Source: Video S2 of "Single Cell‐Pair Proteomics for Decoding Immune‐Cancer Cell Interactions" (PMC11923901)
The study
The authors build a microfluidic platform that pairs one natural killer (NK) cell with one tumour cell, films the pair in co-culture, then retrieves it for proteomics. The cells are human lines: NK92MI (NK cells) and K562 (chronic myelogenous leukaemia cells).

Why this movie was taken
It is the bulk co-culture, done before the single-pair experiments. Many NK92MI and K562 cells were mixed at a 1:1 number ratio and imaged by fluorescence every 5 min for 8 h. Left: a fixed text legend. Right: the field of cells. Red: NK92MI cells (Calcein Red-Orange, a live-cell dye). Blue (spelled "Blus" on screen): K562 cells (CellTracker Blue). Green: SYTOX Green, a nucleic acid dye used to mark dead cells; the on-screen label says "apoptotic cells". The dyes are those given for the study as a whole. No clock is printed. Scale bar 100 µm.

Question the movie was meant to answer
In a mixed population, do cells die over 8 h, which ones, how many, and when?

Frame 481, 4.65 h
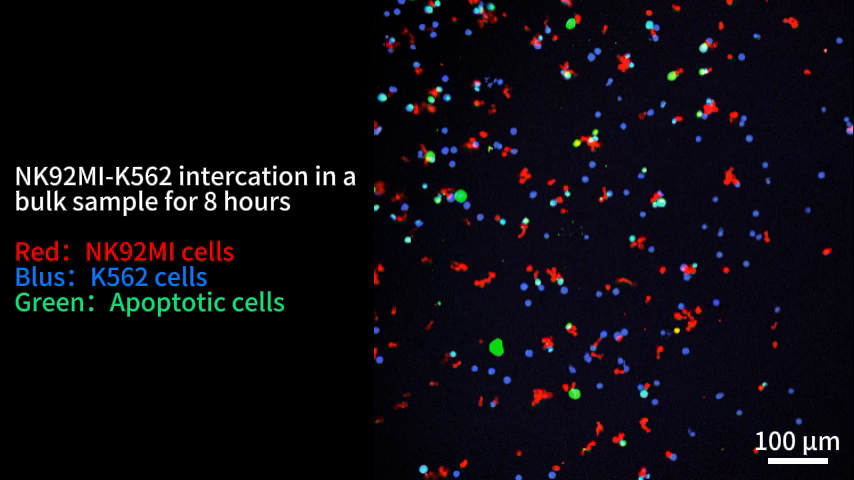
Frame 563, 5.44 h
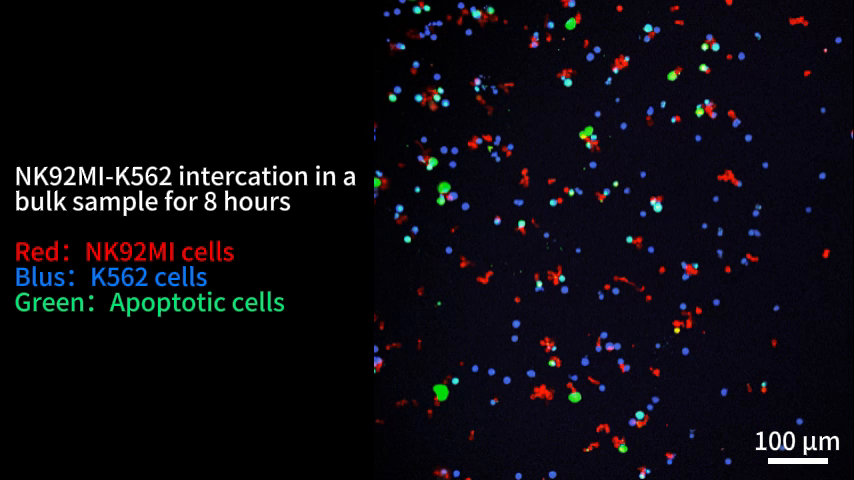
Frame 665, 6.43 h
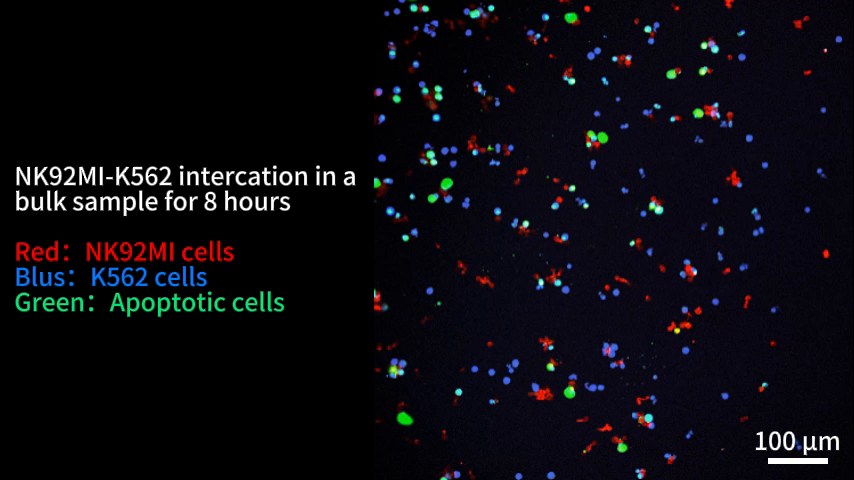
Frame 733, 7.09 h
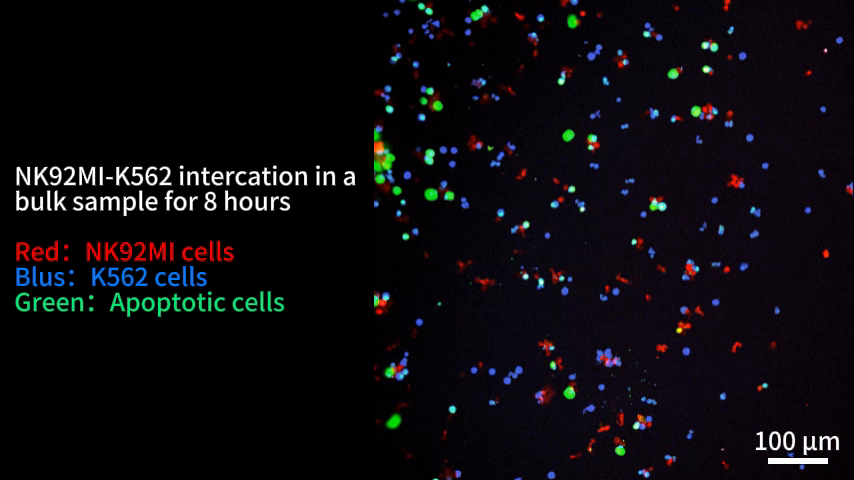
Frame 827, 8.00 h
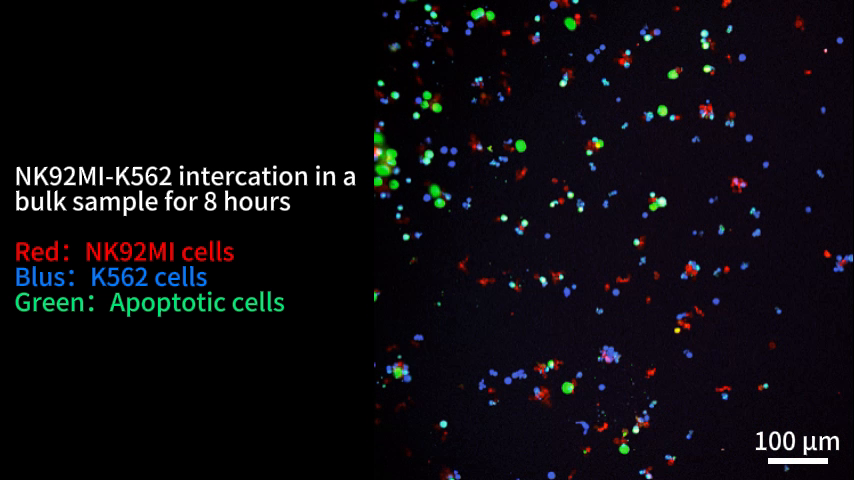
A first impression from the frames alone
Several K562 cells gather around an NK core and stay SYTOX-negative for about two hours. Frames: K562 cells collect like petals around calcein-positive material from about 5.8-6.1 h, and the group shows no clear SYTOX uptake to 8.0 h, although NK contact went with membrane failure elsewhere. By the end its outline is more lobed. A mixed group at lower left has a similar layout but includes SYTOX-positive bodies. Inference: the NK core may be exhausted of lytic granules, inhibited or dying; the K562 cells may be dying by a SYTOX-negative route; or this may be adhesion without synapses.

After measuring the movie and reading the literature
A late cell cluster built from older groups
In one late cluster of about six leukaemia cells around killer cells, built by the merging of three groups already in contact, about three central cells take up no visible death dye by the end of the film, while about three edge cells break up or stain weakly.

The cause of this cluster is untested: the file has no depth, caspase or granule signal. What follows separates what was seen from what is inferred.

Seen, in one cluster: about six K562 cells end up around red NK material. They did not gather singly. One trio, red between two K562, is present in the first frame; a neighbouring group becomes a trio by about frame 225; the two merge at about frame 621-629 and a third group joins at about 707-713. Contact in the first trio, as seen in projection, therefore began long before the two hours reported. The NK cell may have changed, since a second one touches it around frames 421-461.

About three of six K562, in the middle, stay at baseline colour (green/blue 0.45-0.49), beside a dead cell reading 252-255 green. About three do not stay clean. The right-hand pair rises to 0.63 and then eases to 0.57; the left edge fragments and shows a green spot from frame 807. This staining is weak and never crosses the cut used for the field. So 'no SYTOX uptake' holds for the middle only, and one of the older groups was probably affected too.

The most likely reading, at about 55%, is that NK and K562 cells in long contact without strong membrane failure drifted together and stuck. In rough tracking, 36 of 44 tracks with 2 h of apparent contact did not convert before the track ended, and the authors found 76 of 100 pairs non-cytotoxic over 4 h. Against it, contact goes with death here: by the end only 0.33 of contacting objects are unstained, against 0.69 without contact.

Exhaustion is not excluded. No kill by the trio NK material appeared in the stills, but they are sparse and earlier kills are unknown. NK death is undecided, because my red comparison used unequal masks. Slow death reported late by SYTOX is the strongest rival and probably applies at the edges.

Fig. 3 and Fig. S5 were opened. The cluster is visible in Fig. S5 but not mentioned in what was read. The printed '8 h' panel, apparently later than the movie's end, still has a mainly blue middle. Its '6 h' panel matches movie frame 801, so hours are uncertain by one or two.

The nearest paper opened, PMC4820656, already shows a non-killing NK cell with several K562. What is left is a single example of merging contact groups, of modest interest.

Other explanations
1. Cells dying by a route SYTOX reports late or weakly, about 20% for the whole cluster. For: about 3 of 6 bleb or stain weakly, and lobed, dim objects multiply in the field. Against: about 3 of 6 stay at baseline, and the printed '8 h' panel still has a mainly blue middle. Untested: caspase.
2. Granule exhaustion, about 12%. Against: no kill by the trio NK material was seen in the stills. Weak, since stills are sparse, NK identity may have changed at frames 421-461, and kills before filming or by the third NK cell are open. Untested: granules.
3. NK cells dying or failing, about 8%. My red comparison does not decide this. Cluster median red at the end is 123.5 against 103 for the field, but the cluster mask used a higher cut (90 against 60), which favours the cluster; the right third reads 119, and at frame 201 the cluster was lower (191 against 195).
4. Overlap in depth without contact, or an NK cell inside a K562, about 5%. Red slides between overlapping and separate positions, which favours overlap over engulfment.
5. Display hiding green: strong staining would be seen (control 252-255); weak staining might not.

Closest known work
Nearest: PMC4820656 (passages opened). Single primary NK cells with three to four K562 in microwells, including a non-cytolytic NK cell over 12 h; about 75% of resting NK cells non-cytotoxic. Same: NK cell beside several surviving K562. Differs: primary cells, confined wells, no merging described in the passages read. Left as new: one open-field example of contacting groups merging.
PMC5216932 (passages opened): NK92-MI contacts often longer than 1 h, but with U-2 OS and with effective killing.
PMC8976335 (passages opened): NK-92 serial killing of K562 stopped after 6 h in one shown assay; about 1.6 kills per NK cell at 8 h; chromium release, no imaging. This is compatible with exhaustion as well as with non-killing cells.
PMC5562680 (passages opened): NK-92MI on MCF7, killing depends on confinement.
PMC8323222 (search abstract only): apoptotic and necrotic modes of NK killing.

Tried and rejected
Nearest-neighbour tracking from frame 301 kept 48 of 156 objects to the end; replaced by watershed and assignment tracking, used as rough support only. Rejected: free K562 collecting round one core; a wholly SYTOX-negative cluster; 'both trios unkilled', my own earlier wording, because the left edge probably comes from a trio cell; 'the cluster keeps red at least as well as the field', also mine, because the masks differ. Lobing by solidity was not taken as apoptosis, since touching cells lower it too. Dimmer blue at frames 201-241 lies outside the finding. A denser identity trace of the NK cells was not run within the call limit.

